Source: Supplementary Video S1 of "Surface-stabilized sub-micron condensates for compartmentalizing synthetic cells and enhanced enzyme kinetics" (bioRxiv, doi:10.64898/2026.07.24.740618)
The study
The authors work with PRE, a pH-responsive elastin-like polypeptide known to phase separate below about pH 5.7, and Surf-PRE, a diblock protein made of PRE fused to a hydrophilic elastin-like block. They test how Surf-PRE and the speed of acidification affect PRE condensates, in bulk and inside synthetic cells. No living cells are filmed.

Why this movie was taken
It is a representative time-lapse of the synthetic cells, which are microfluidic water-in-oil-in-water double emulsions about 25–30 µm across, each an aqueous lumen inside a thin oil shell. The lumen was loaded with 20 µM PRE and 2 µM Surf-PRE. The outer solution is an acidic feed (100 mM HCl, 50 mM NaCl, 1% Tween-20; the faster of two triggers), and pH equilibrates across the shell. Red is Alexa Fluor 647 on 4 mol% of the PRE; Surf-PRE is not stated to be labelled. Single fluorescence panel; printed clock 0 to 710 s; scale bar 10 µm. Frame interval and whether it is a single plane are not stated.

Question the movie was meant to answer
How does the distribution of labelled PRE in the double emulsions change, if at all, during acidification with Surf-PRE present, when and where?

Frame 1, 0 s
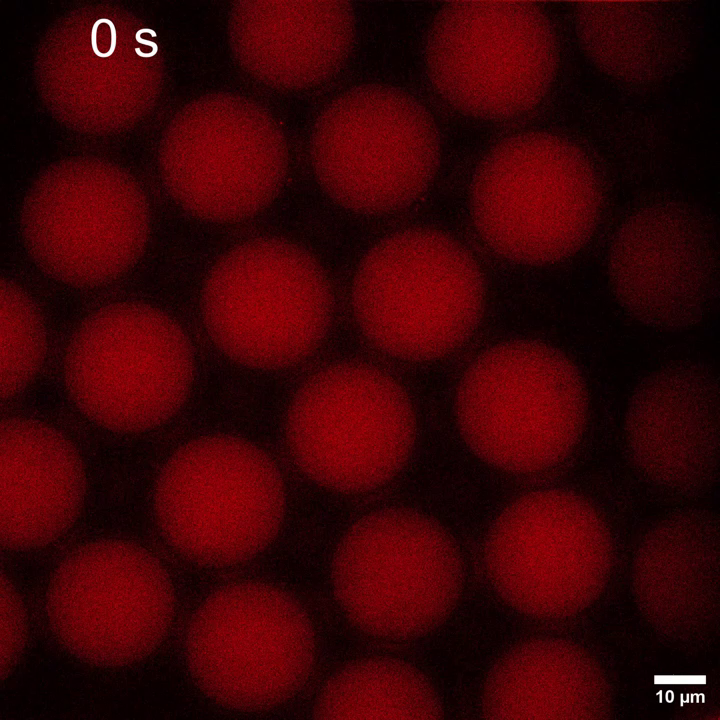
Each synthetic cell is an aqueous lumen, about 25 µm across, enclosed by a thin oil shell and holding PRE with a tenth as much Surf-PRE. PRE is an elastin-like polypeptide whose solubility depends on charge. Above about pH 5.7 it stays hydrated and dissolved. Below that, protonation, probably of acidic side chains, removes charge, so the chains favour each other over water and demix into protein-rich condensates. Surf-PRE carries the same responsive block joined to a hydrophilic one, so it could act like a surfactant, with its PRE block in the condensate and its soluble block facing the lumen. Whether it does is what the experiment probes: as acid equilibrates across the shell, PRE may condense, and Surf-PRE could affect how many droplets form, how large they grow and whether they fuse or wet the lumen boundary.

At 0 s PRE is still in its one-phase state. Labelled PRE fills every lumen evenly, with no resolvable puncta, no bright rim and little signal outside, so the shell is retaining it and the lumen has probably not yet crossed the transition pH. Clusters below the resolution limit cannot be excluded. The dimmer synthetic cells along one side probably reflect uneven illumination or focus rather than less PRE.

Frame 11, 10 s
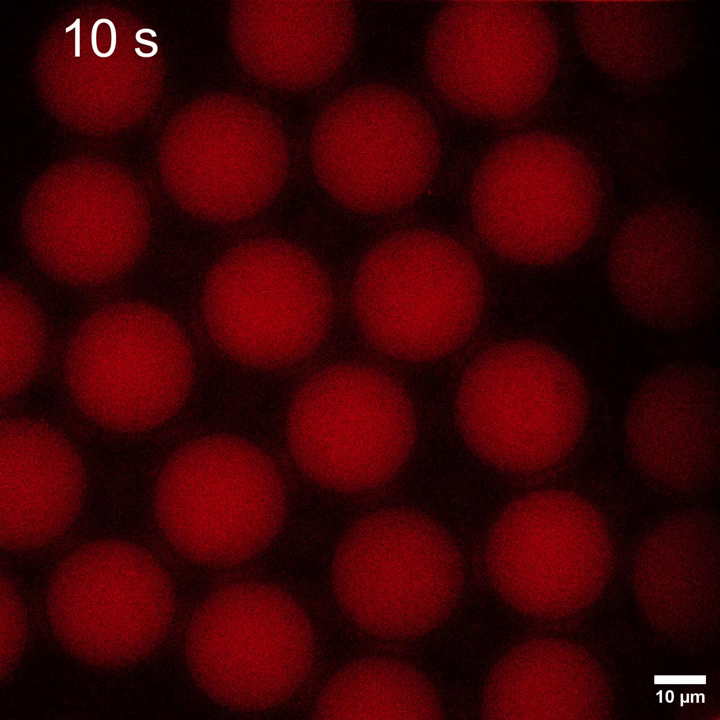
PRE remains in its one-phase state through the first 10 s. Labelled PRE still fills each lumen evenly, with no puncta, bright rim or loss to the outside, so neither condensation nor visible wetting of the lumen boundary has begun, and the lumen has probably not yet dropped below the transition pH.

A small ion would diffuse across a lumen this size in well under a second, or in a few seconds if buffering slowed it. If acid was already outside at 0 s, which is not stated, the delay therefore more likely lies in acid crossing the oil shell, or in buffer and the proteins' own acidic groups taking up the first protons. PRE could also be past its threshold but still nucleating, or forming clusters too small to resolve; this frame cannot separate these.

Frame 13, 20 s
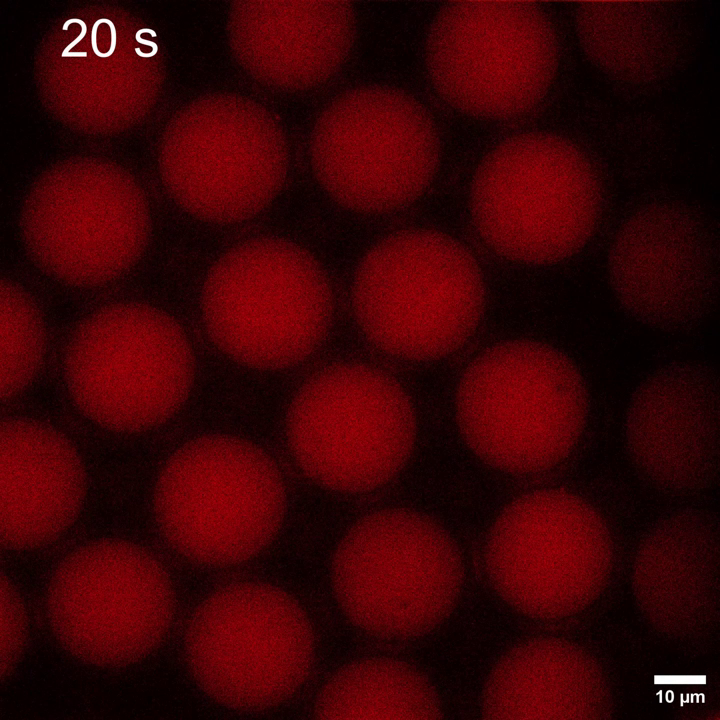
PRE stays dissolved and evenly spread through every lumen at 20 s, with no resolvable puncta, cleared zones or bright boundary layer, so the wait before any condensation now extends to at least 20 s. If acid was present from the start, this strengthens the case that entry across the shell or proton uptake by buffer sets the pace, since diffusion within the lumen should be faster, although slow nucleation remains possible.

The lumens also keep their diameter, so the acidic feed has not driven enough water across the shell to visibly swell or shrink them. PRE therefore stays near its loaded concentration, and any later demixing would more likely come from the pH change than from PRE being concentrated by water loss. Labelled PRE looks at most marginally dimmer, without gathering anywhere; bleaching or a small focus change could explain that, so it is not evidence of condensation.

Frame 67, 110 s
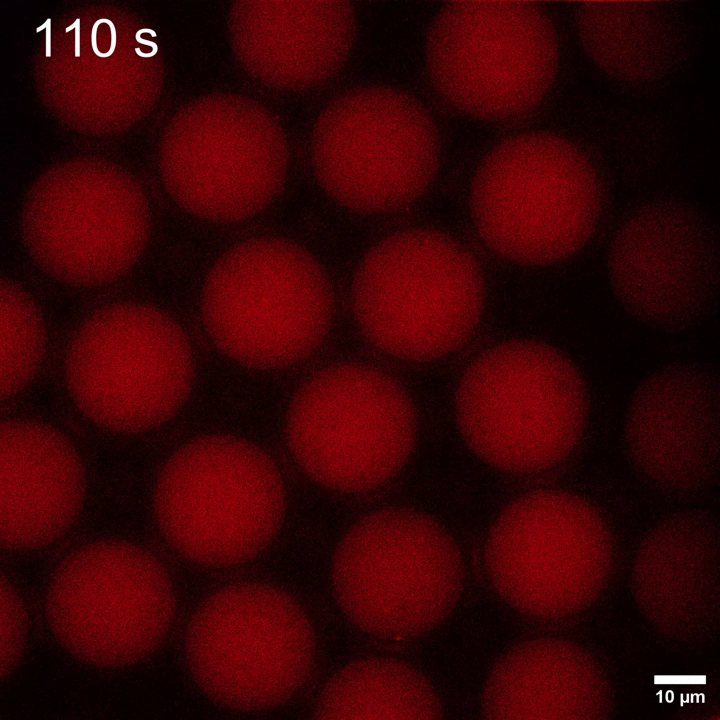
PRE remains dissolved in every lumen through 110 s: the labelled protein stays evenly spread, with no population of puncta, no depleted lumen around them and no coating on the boundary. The first clear exception is one slightly dimmer lumen, where a bright speck about 1 µm across sits on the edge at 100 s, with a much fainter one elsewhere on the same edge. At 110 s a dimmer speck lies about 5 µm along from the first. Faint specks have also drifted in a few gaps between synthetic cells since the start, so this is not yet secure evidence of condensation, although the 100 s speck is clearly brighter than those.

If acid was outside from the start, a lag of well over a minute far exceeds the seconds needed for mixing within a lumen. This favours slow passage across the oil shell, or buffering of incoming acid, as the pacing step. Slow nucleation is harder to sustain as the sole cause but is not excluded. Alexa Fluor 647 is largely pH-insensitive, so its signal, down only about 5% in every lumen alike, cannot show how far the lumen has acidified; only PRE's redistribution would reveal the threshold being crossed. Unchanged diameters and the lack of visible leakage indicate that the shells remain intact.

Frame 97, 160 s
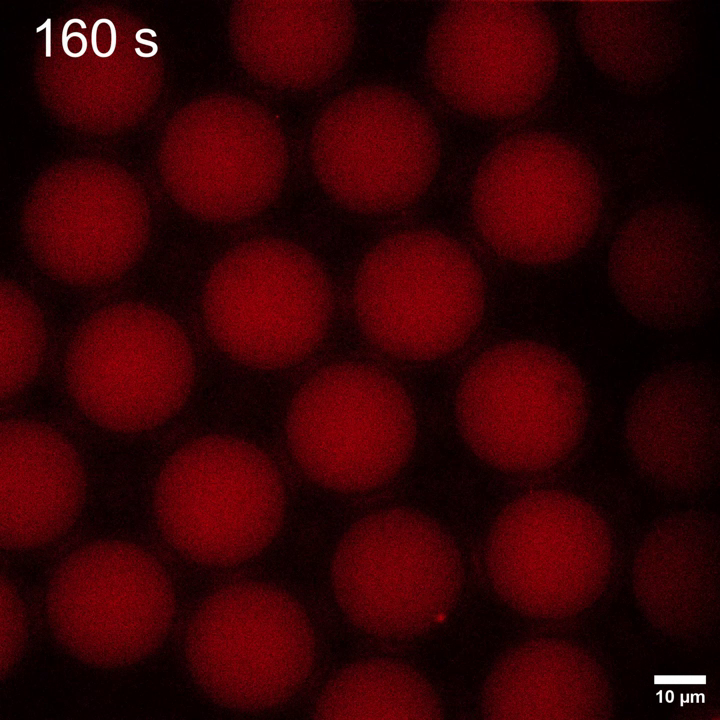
Almost all of the PRE is still dissolved at 160 s: every lumen keeps an even signal, with no population of condensates, no clearing and no continuous boundary coat.

The exception is the slightly dimmer lumen. After the edge particles at 100 and 110 s, a faint one shows near its centre at 120 s, one at another part of the edge at 130 s and none in either place at 140 s, then one at the edge again at 150 and 160 s. This could be one mobile particle passing through the focal plane, but the fainter second particle at 100 s suggests several. Their return to the same lumen makes my earlier caution too strong: they may be early PRE condensates. Growth is not shown, however. The particle is brighter than at 110 s but no brighter than at 100 s, and it looks broader and dimmer at 160 s than at 150 s, as a change of focus would give. A pre-existing aggregate, or a particle on the shell or just outside it, remains possible.

If these are condensates, this lumen has probably acidified or nucleated ahead of its neighbours, since acid entry and nucleation can both vary between shells.

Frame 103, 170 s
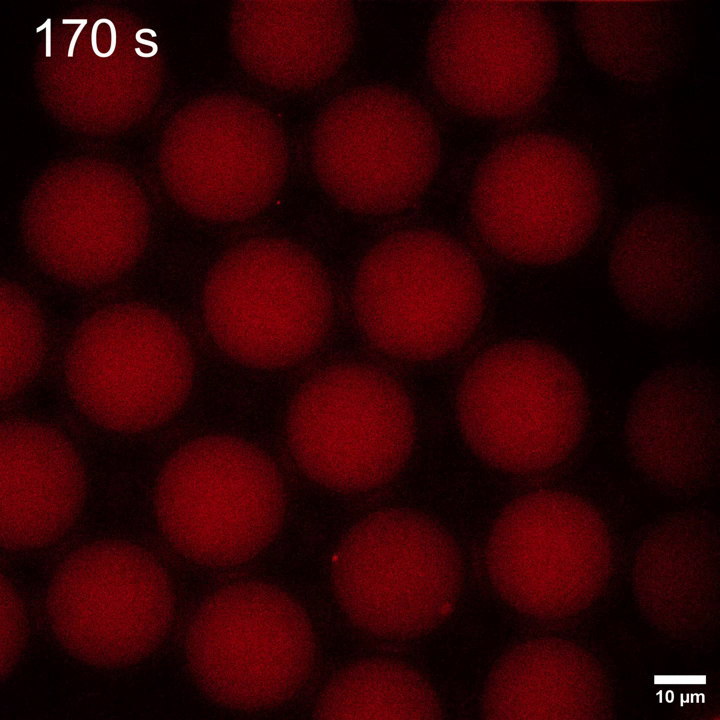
PRE is still dissolved in nearly every lumen at 170 s, but the dimmer lumen now shows two distinct particles at once, on widely separated parts of its edge. This strengthens the hint from 100 s that there are at least two, so the earlier sightings need not be a single one wandering. The one seen at 160 s has shifted about 2 µm along the boundary and looks fainter and more diffuse, more likely leaving focus than dissolving.

If these are PRE condensates, this lumen has nucleated more than once, and their position could mean weak wetting of the oil boundary, or simply settling or drifting there. However, small specks also lie just beyond the lumen edge of another synthetic cell, so labelled aggregates on or outside the shell remain a real alternative. With no general clearing or boundary coat, whatever has condensed is a small fraction of the PRE.

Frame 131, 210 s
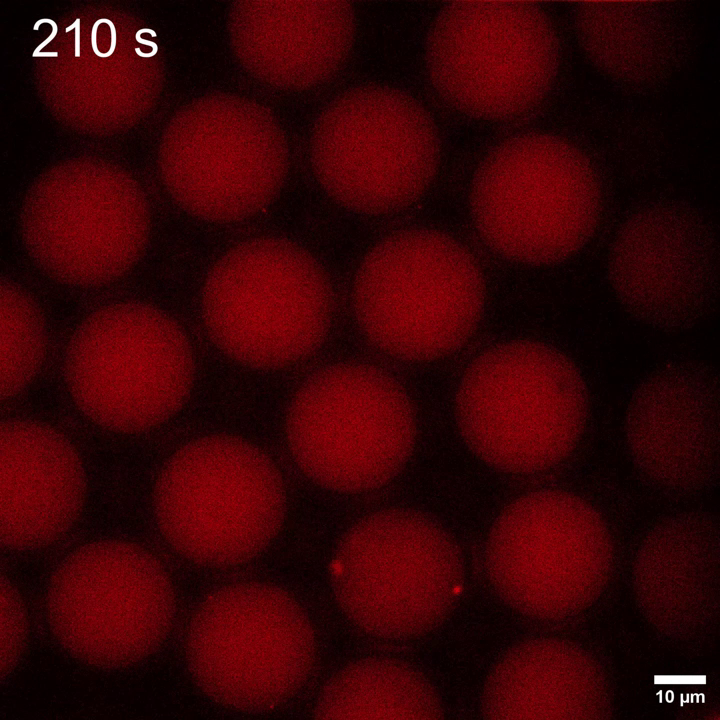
Demixing, if that is what this is, is still confined to one synthetic cell. PRE stays dissolved elsewhere, while the dimmer lumen shows four or five particles at 180 s, so my count of at least two was low. At 190 s a sharp one lies well inside its outline. At 200 s two sit a few micrometres apart near one edge, and at 210 s that edge carries one broader, softer spot, with a compact particle on the opposite side. Fusion is possible, but a particle leaving focus explains this equally well.

Particles a micrometre or so across, shifting several micrometres in 10 s, would fit Brownian motion in a watery lumen, so they are probably not firmly anchored to the oil boundary. Repeated sightings strengthen the case for early PRE condensates, perhaps because this lumen acidified first. However, similar faint specks lie beside other synthetic cells, so pre-existing aggregates or particles on the shell remain possible. The lumen shows no clear further dimming, so most of its PRE is still dissolved.

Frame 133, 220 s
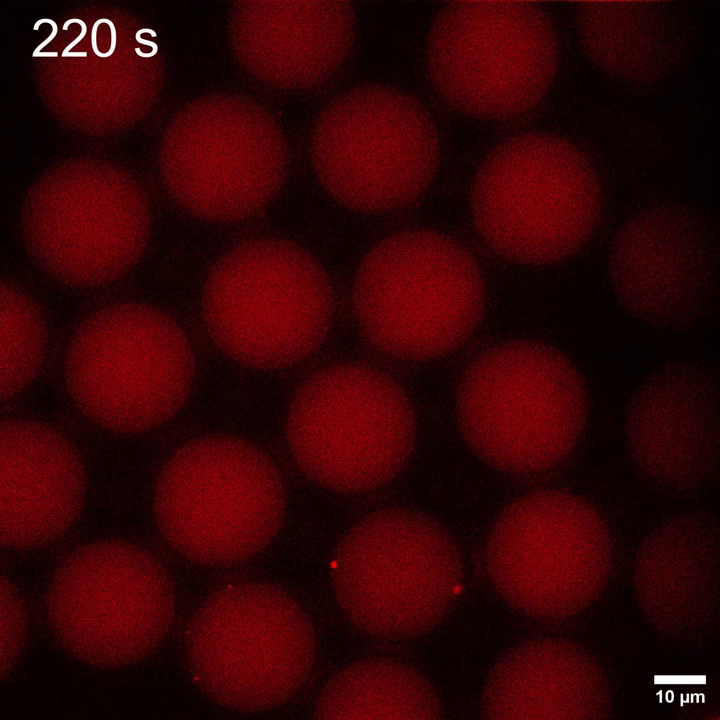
PRE is still dissolved in nearly all of the lumens' volume at 220 s, and the particles continue to collect at boundaries rather than inside. In the dimmer lumen, the broad spot of 210 s is now one compact, bright particle less than 1 µm away, right on the lumen outline, while the particle on the opposite side has held its place. The sharpening could be two condensates having fused and rounded up, but one particle returning to focus is simpler.

Because both stayed put for 10 s, I should soften my last note: some particles may be held at the oil boundary, at least briefly, perhaps by weak wetting. A neighbouring lumen now has about three faint specks around its edge, some apparently just outside it. These could be early condensates at its boundary, but they equally suit labelled debris on the shell. The lumens have faded by about a tenth since 0 s, but equally in those with and without particles, which suits bleaching rather than loss of dissolved PRE. With no particles throughout the lumens, bulk demixing has not visibly begun.

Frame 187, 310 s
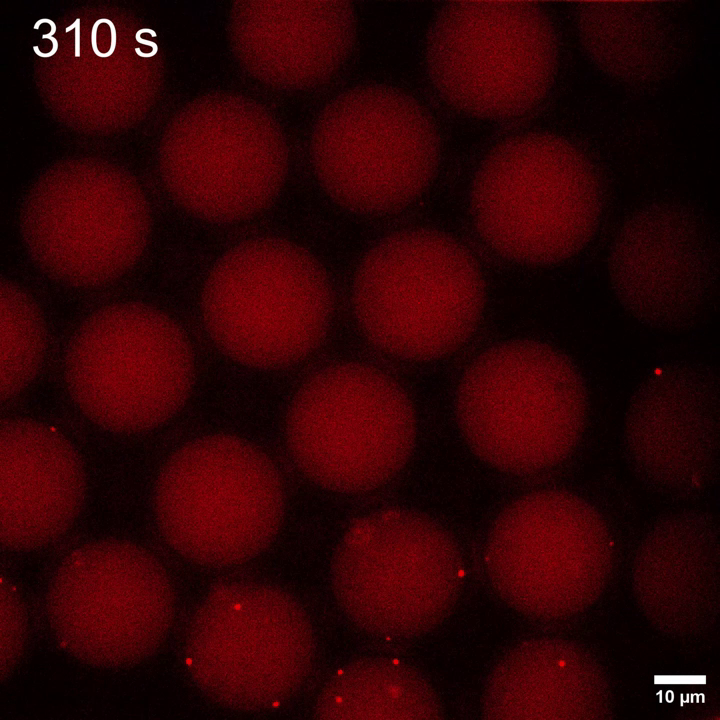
PRE now appears to be condensing in a growing number of synthetic cells. Bright particles spread clearly beyond the first lumen from about 240 s, when one lay inside a neighbour, and by 310 s they mark roughly eight to ten synthetic cells, mostly on the same side of the group; several lie well inside lumen outlines. This shared rise weakens the idea of static debris, though drifting external particles remain possible. Lumens are probably crossing the threshold at different times, perhaps because acid reaches them or crosses their shells unevenly.

In the first lumen, a particle was seen repeatedly along the same stretch of edge from 220 to 290 s, shifting by a few micrometres. If it is a single condensate, it may be sliding on the boundary, loosely held rather than fixed. Soft patches there at 310 s are probably out-of-focus condensates.

The lumens stay evenly filled. They have lost about 15% of their signal since 0 s, but lumens with and without particles fade alike, so bleaching explains it better than depletion. Little depletion is expected early on: a 1 µm condensate enriched several hundredfold would hold only a few percent of a lumen's PRE.

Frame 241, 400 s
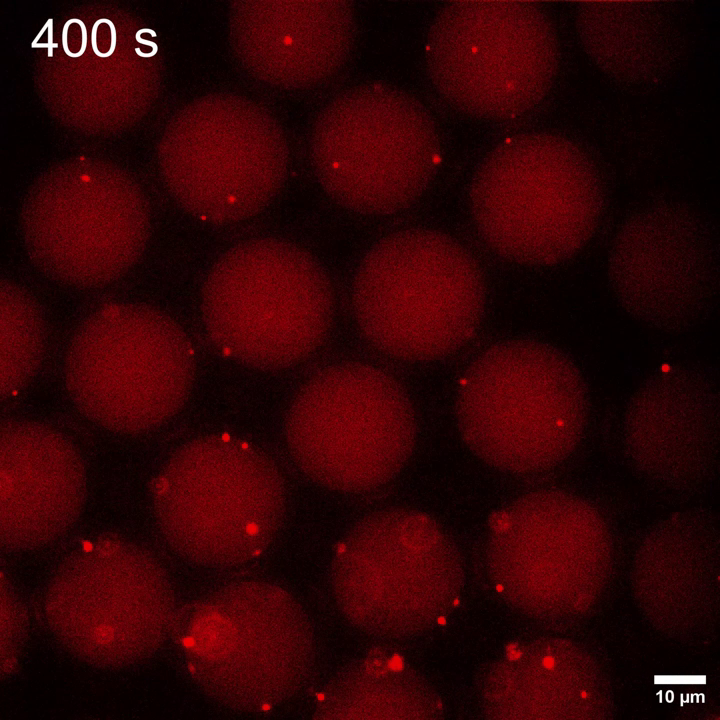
PRE demixing has now spread through most of the group. Condensates first multiplied in the synthetic cells on the side that already had them, then appeared across the rest between about 320 and 390 s. That second step had no clear direction: one lumen at the far edge of the group held a particle by 320 s, before most middle ones, while others on the far side followed at 350–390 s. The head start of one side suggests acid arrived there sooner or crossed those shells earlier, but beyond it a steadily advancing front is not evident, and differences between individual shells or in nucleation may matter as much. Particles now lie within or directly along lumen outlines in nearly every synthetic cell, making my debris and outside-the-shell alternatives unlikely for most of them.

Condensates are also growing: the largest sharp ones are about 2–2.5 µm, against roughly 1–1.5 µm at 310 s, mainly in the earliest lumens. Capture of dissolved PRE and fusion could both contribute, but no merger can be followed. Broad, faint rings appearing from 340 s are probably defocused condensates, though hollow structures are not excluded. Lumens with many and few condensates remain equally bright relative to their start, so much PRE probably remains dissolved.

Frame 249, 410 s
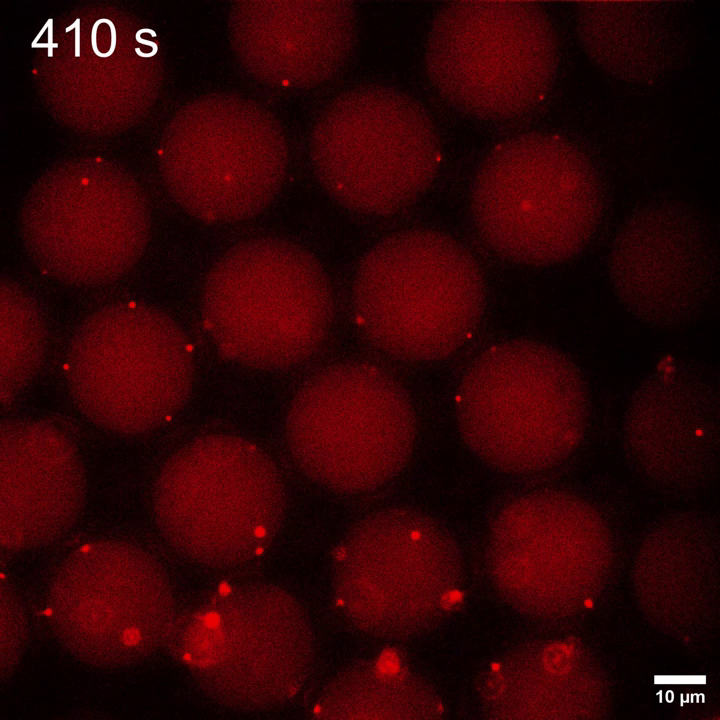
PRE condensates are being redistributed more than newly made over these 10 s, and most stay mobile. In one early lumen the largest condensate shifts about 1.5 µm, while many smaller ones elsewhere change place entirely, as Brownian motion in a watery lumen would predict. Several now mark the lumen boundary, including four around one synthetic cell that showed one clear particle at 400 s, but none spreads into a coat, so any wetting is weak.

The broad rings are now better explained as defocus: one gives way to a compact condensate at nearly the same place, while sharp ones elsewhere become ring-like or lobed patches.

Two condensates nearly 5 µm apart on one boundary are replaced by a lobed cluster nearby. They may have met without rounding into one, perhaps because Surf-PRE slows fusion, but overlap at different heights would look alike. One central lumen shows no clear condensate at 400 or 410 s, although bright particles lay within it at 340 and 370 s, so they have more likely left focus than failed to form. All lumens remain evenly bright, so much PRE is still dissolved.

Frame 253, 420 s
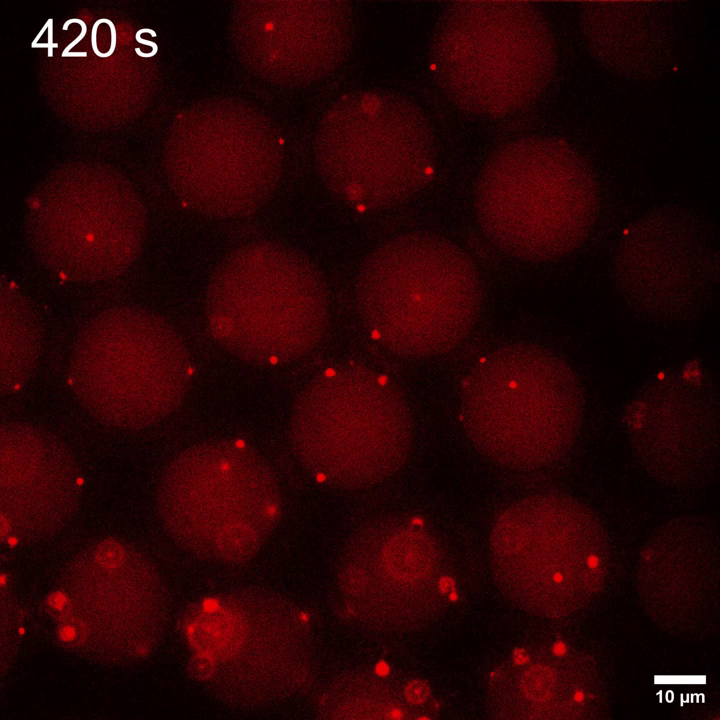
PRE condensates are again visible in the central lumen that showed none at 410 s: three compact bodies, about 1.5–2 µm across, mark its boundary at 420 s. Bodies that large more likely moved into the imaged plane than formed within 10 s, and this lumen had already shown particles at 340 and 370 s, so its PRE had probably demixed earlier.

Across the group, many condensates have changed position yet sit right on the lumen outline, with others inside. I would therefore add sliding along the oil boundary to my picture of free Brownian motion: they may be weakly held there while still mobile, without spreading.

Every lumen also loses roughly a fifth to a quarter of its glow and looks about 4% narrower in this single 10 s step, whether it holds many condensates or few. Draining of dissolved PRE would follow each lumen's own condensate load, and shrinkage would concentrate the label, not dim it. A shift of focus, perhaps with a change of imaging conditions, fits better and suits the more prominent concentric rings. This step is therefore not evidence of depletion or water loss, and brightness and apparent condensate size cannot be compared directly across it. Numerous separate condensates would suit Surf-PRE slowing fusion, but the movie shows no Surf-PRE-free comparison.

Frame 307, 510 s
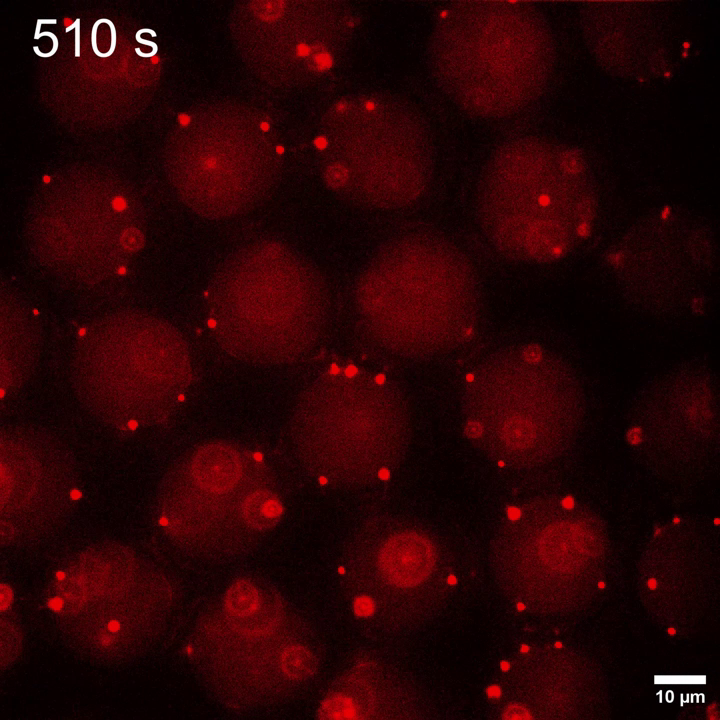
PRE condensates are coarsening across the group, not only in the earliest lumens. Sharp bodies in middle and far lumens now commonly reach about 2 µm and some 3 µm, and the largest in the early ones about 4 µm, although bright bodies saturate the image and so look somewhat too large. One far-side lumen that showed no clear condensate from 420 to 450 s gains several around 460 s and larger ones by 510 s. It had already shown bright particles at 360 and 390–410 s, so these have probably grown and come back into focus, not formed for the first time.

The glow between condensates has fallen only a little since the step at 420 s, about as much as the earlier slow fading would predict in most lumens, and more in the earliest one. That is consistent with some dissolved PRE draining into condensates there, but does not establish it. Two central lumens look brighter than the rest, yet both carried condensates by 460–490 s, and broad central glow in them may be condensates out of focus. Diameters show no continuing decrease, weakening the water-loss idea.

Capture of dissolved PRE and fusion could both feed growth, but with condensates still moving in and out of focus, no merger can be followed. Some close neighbours remain distinct, and boundary condensates stay compact rather than spreading. Slow fusion with weak wetting would fit, and Surf-PRE might contribute. Concentric rings around central spots further favour defocus over hollow condensates.

